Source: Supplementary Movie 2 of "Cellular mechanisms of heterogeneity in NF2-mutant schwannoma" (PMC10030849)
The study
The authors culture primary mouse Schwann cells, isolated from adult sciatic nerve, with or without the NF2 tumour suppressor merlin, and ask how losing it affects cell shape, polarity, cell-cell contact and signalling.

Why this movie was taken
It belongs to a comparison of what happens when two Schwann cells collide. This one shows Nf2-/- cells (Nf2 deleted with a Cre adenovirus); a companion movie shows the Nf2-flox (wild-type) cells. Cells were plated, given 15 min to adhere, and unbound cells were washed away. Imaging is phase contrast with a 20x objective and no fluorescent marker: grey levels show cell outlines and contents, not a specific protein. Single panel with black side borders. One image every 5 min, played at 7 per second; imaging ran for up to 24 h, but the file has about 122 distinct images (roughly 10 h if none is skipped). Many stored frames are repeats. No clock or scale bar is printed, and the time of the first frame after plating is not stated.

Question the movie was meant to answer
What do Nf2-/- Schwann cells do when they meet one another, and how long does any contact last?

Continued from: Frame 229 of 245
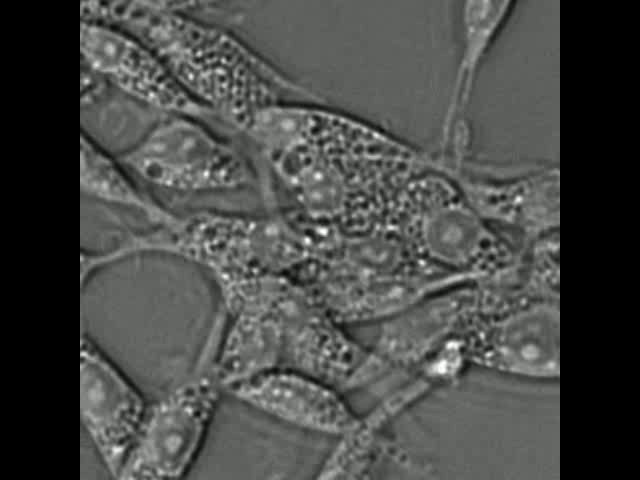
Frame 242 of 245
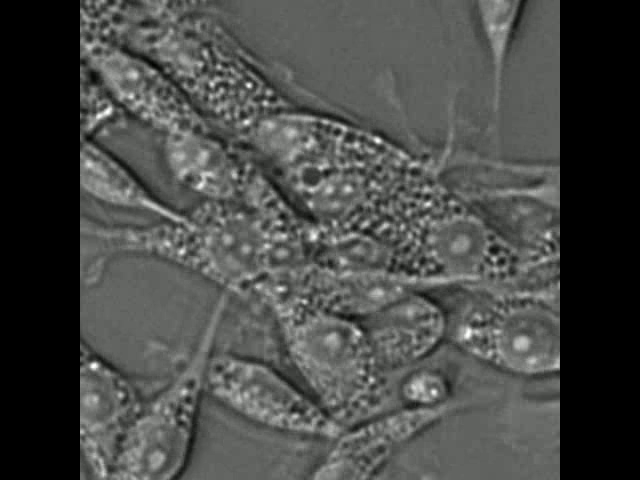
The group trades one contact for others again, so its cohesion comes from many junctions breaking and re-forming. The lower cell withdraws from its margin beside the crossing cell and lengthens toward the compacted spindle cell, its nucleus becoming distinct. The crossing cell's straight process tapers but still reaches the group, so its re-made contact has lasted about 40 min so far. On the far side, the thin cell's border first crinkles, then rounds into a smooth lobe as a gap opens beside the large far-side cell, so contraction probably overcame adhesion there. Meanwhile the compact cluster cell pushes a granule-filled process along the chain to rejoin the centre, though a dark cleft persists beside it.

The small upper cell crawls outward and its tether thins until attachment is uncertain, while fine sprouts with flared tips extend nearby. The bright lumps become a body inside a rounded rim, fitting engulfed apoptotic debris or a free apoptotic body. The straight process of the cell entering from outside stays close to the far-side cell. Counting its one short break, the first collision's contact began about 4 h 20 min ago.

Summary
Schwann cells crawl by protruding at one end, adhering and pulling the body forward. Here, cells lacking merlin kept doing this after collision, so separate groups joined into a persistent but constantly rearranging network. The movie holds 58 distinct images, about 4¾ h at 5 min each. Some contacts existed at the start. At about 25 min, a cluster cell reached the neighbouring group, advanced into it, and others followed in a chain. From about 1 h, cells slid along their neighbours, and gaps opened and re-closed, probably as traction and adhesion shifted. At about 1½ h, three neighbours rounded up. Two visibly divided and one probably did between about 1¾ and 2¼ h, and daughters respread within the group. A fourth cell rounded at about 2¾ h and divided at about 3½ h. Later, marginal cells pulled outward, including the one that had collided first, and some peripheral contacts broke and re-formed. The joined core survived to the end.

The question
The movie answers this partly. After meeting, most cells adhered, broadened their contacts and kept moving along each other. The first followed collision began at about 25 min (between frames 1 and 32). The crossing cell stayed joined to the group, with changing partners, until its stretched link broke about 3 h 25 min later (between frames 186 and 208). It was apart for about 10 min, touched again, and was still attached at the end. Other contacts outlasted the movie: the second follower slid onto the group at about 1 h 55 min and its nucleus travelled deep into it without leaving. A slender process contact with the spindle cell lasted only about 15 min. Earlier work found that cultured Schwann cells nearly always retract and turn away on contact (PMC11052573). The Nf2-flox companion, filmed at the same rate, shows sparser, mostly bipolar cells; a pair followed there lay side by side for about 30-40 min, then separated. That contrast fits longer contact without merlin, but one field each, at different densities, cannot prove the cause.

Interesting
First, three neighbours entered mitosis nearly together, within about 10 min, while embedded in the group; two others later rounded in the same 5-min step. Shared growth signals, contact-relayed cues or chance could explain this. The divisions are secure for three cells in all; coordination is uncertain. Test with FUCCI reporters in many Nf2-/- and Nf2-flox fields, comparing mitotic clustering with randomized positions.

Second, rounding to division took about 20 min in the central cell, 35 min in the lower cell and 40-45 min in the cluster cell, so crowding did not visibly block mitosis. A far-side cell that rounded with the cluster cell instead shrank and fragmented. It may have died in mitosis; this is tentative. Test with H2B and tubulin reporters plus a caspase sensor at different densities.

Third, gaps repeatedly opened and re-closed, and the first collider left only after binding a cell outside the group, so cohesion may depend on junction turnover and on competing attachments under tension. The behaviour is clear; the mechanism is a guess. Test with N-cadherin imaging, traction microscopy, and Rac, PAK or myosin inhibition, with merlin re-expression.

